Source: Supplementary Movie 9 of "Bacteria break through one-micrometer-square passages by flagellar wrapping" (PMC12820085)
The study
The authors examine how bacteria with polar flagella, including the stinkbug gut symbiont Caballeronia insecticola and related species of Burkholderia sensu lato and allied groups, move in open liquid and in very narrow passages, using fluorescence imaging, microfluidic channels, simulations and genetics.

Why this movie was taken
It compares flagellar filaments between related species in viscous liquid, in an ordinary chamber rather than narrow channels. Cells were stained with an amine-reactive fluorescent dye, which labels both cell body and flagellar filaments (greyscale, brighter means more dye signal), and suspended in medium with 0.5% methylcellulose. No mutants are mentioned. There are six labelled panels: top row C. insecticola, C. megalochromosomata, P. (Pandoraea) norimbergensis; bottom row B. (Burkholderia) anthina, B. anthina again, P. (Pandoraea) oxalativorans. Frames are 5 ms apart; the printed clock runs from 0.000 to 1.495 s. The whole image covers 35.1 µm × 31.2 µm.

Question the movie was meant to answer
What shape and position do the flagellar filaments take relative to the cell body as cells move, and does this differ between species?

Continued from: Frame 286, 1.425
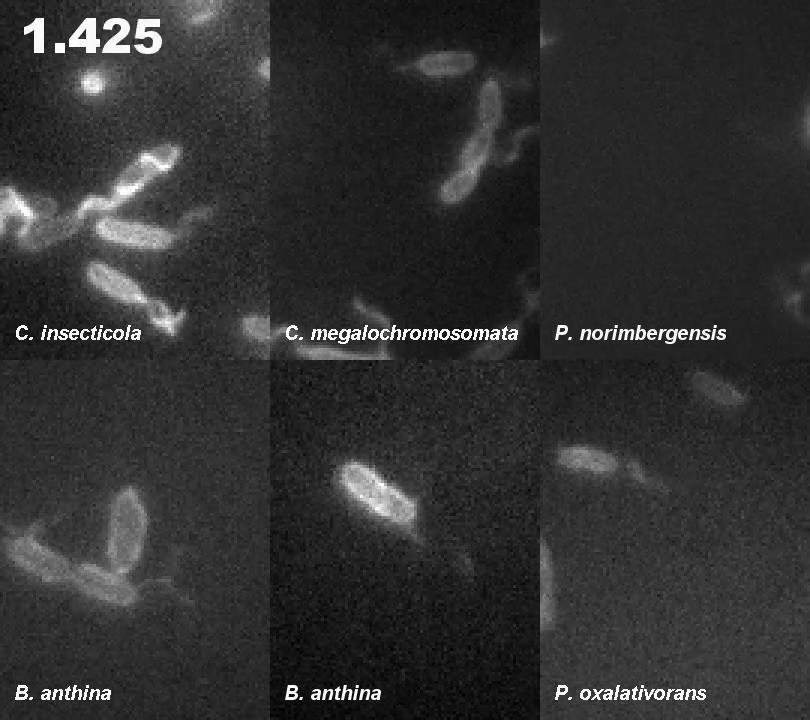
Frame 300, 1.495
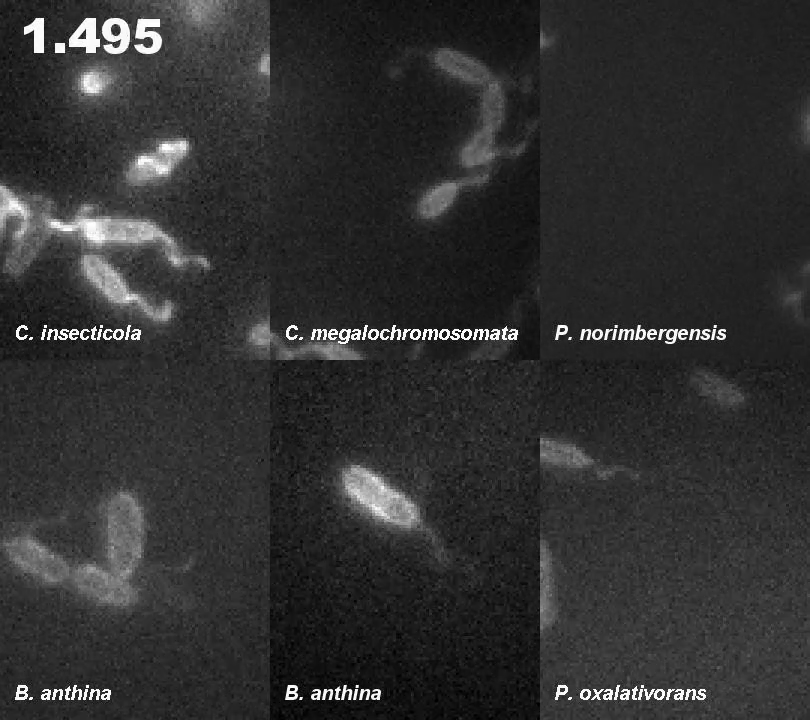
The banded C. insecticola cell swims on in wrapped mode: it advances about 0.5 µm in 70 ms (near 7 µm/s), bright end first, while its oblique bands shift along the body. By 1.450 s it has pulled clear of the filament at its rear, which stays with the dim neighbour that trails it. The adjacent pushed cell slows to about 10 µm/s as its front meets this filament. The cell with the looped tail is still pushed, without a collar.

A C. megalochromosomata cell leaves its neighbours at about 15 µm/s, revealing a trailing filament. P. oxalativorans pushes on at about 16 µm/s.

B. anthina filaments stay extended to the end. Over 1.5 s the isolated cell has moved about 3 µm toward its filament, which turned about ten times per second throughout with bends running from tip to base, so it was probably pulled; the clustered cells only pivoted. Both Caballeronia and both Pandoraea species used wrapped and extended states. With so few cells, the movie cannot show whether B. anthina is unable to wrap or simply did not; filament stiffness, hook mechanics or motor switching could each matter.

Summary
These bacteria swim with rotating polar filaments that can trail as a helix and push the cell, or fold back and wrap around the body so that it advances flagellated pole first. C. insecticola shows the switch most clearly. A pushed cell stalls near 0.28 s, and its filament base loops over the pole by 0.340 s and gathers into a collar by 0.360 s. Coils then reach mid-body by 0.455 s and nearly the whole length by 0.560 s, as the cell reverses. A second cell wraps from about 0.890 s, releases its coils by about 1.13 s and is pushed again. One P. norimbergensis cell wraps around 0.1 s and unwraps at 0.940-1.0 s, and P. oxalativorans releases its filament from about 0.950 s. C. megalochromosomata shows both states in different cells. Bands pass rearward along wrapped bodies, so the coils turn. Motor reversal and basal buckling probably drive switching, but the sense of rotation was not resolved. B. anthina filaments stay outside the body throughout.

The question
The movie answers this partly. Filaments take two arrangements: a wavy, extended tail from a pole, or coils around part or most of the body. Both Caballeronia and both Pandoraea species show both, while B. anthina shows only extended filaments. At 0.000, extended and wrapped C. insecticola cells lie side by side; 0.340 catches wrapping under way; 0.715 shows coils over nearly a whole body; 1.165 shows both unwrapped Pandoraea cells. Wrapping is clear in C. insecticola and C. megalochromosomata but less well resolved in P. oxalativorans. The species difference is suggestive, because only a few B. anthina cells appear, some touching each other, and none swims fast. Their bodies are overexposed early on, which could hide coils, but no bands appear once they dim.

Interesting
1. The isolated B. anthina cell seems to be pulled. It moves about 3 µm in 1.5 s, steadily near 2 µm/s, toward its filament, which turns about ten times per second with bends running from tip to base; in pushed cells of the other species bends mostly run outward. Its filament may bear this load without buckling, perhaps because filament or hook is stiffer. Confidence is moderate for pulling, with one cell, and low for the cause. Tracer beads and filament swaps between species would test it.

2. Wrapping costs speed in open viscous liquid. Single Pandoraea cells go from creeping, or about 10 µm/s, to about 20 µm/s after unwrapping. Wrapped Pseudomonas putida cells are also slower than pushed ones (PMC5711944). Wrapping may instead help in confinement or at surfaces. Confidence is moderate, with two cells. Tracking many switching cells across viscosities and channel widths would test it.

3. Wrapping appears to have two stages: rapid basal folding, then slower spreading of coils. Half-wrapped and nearly fully wrapped C. insecticola cells both make about 5 µm/s, but bands pass about 60 times per second on the first and 30 on the second, as if a longer wrap turns more slowly against more drag. Confidence is moderate for the sequence and low for thrust, with one cell of each. Measuring coil length, rotation and speed in many cells would test it.

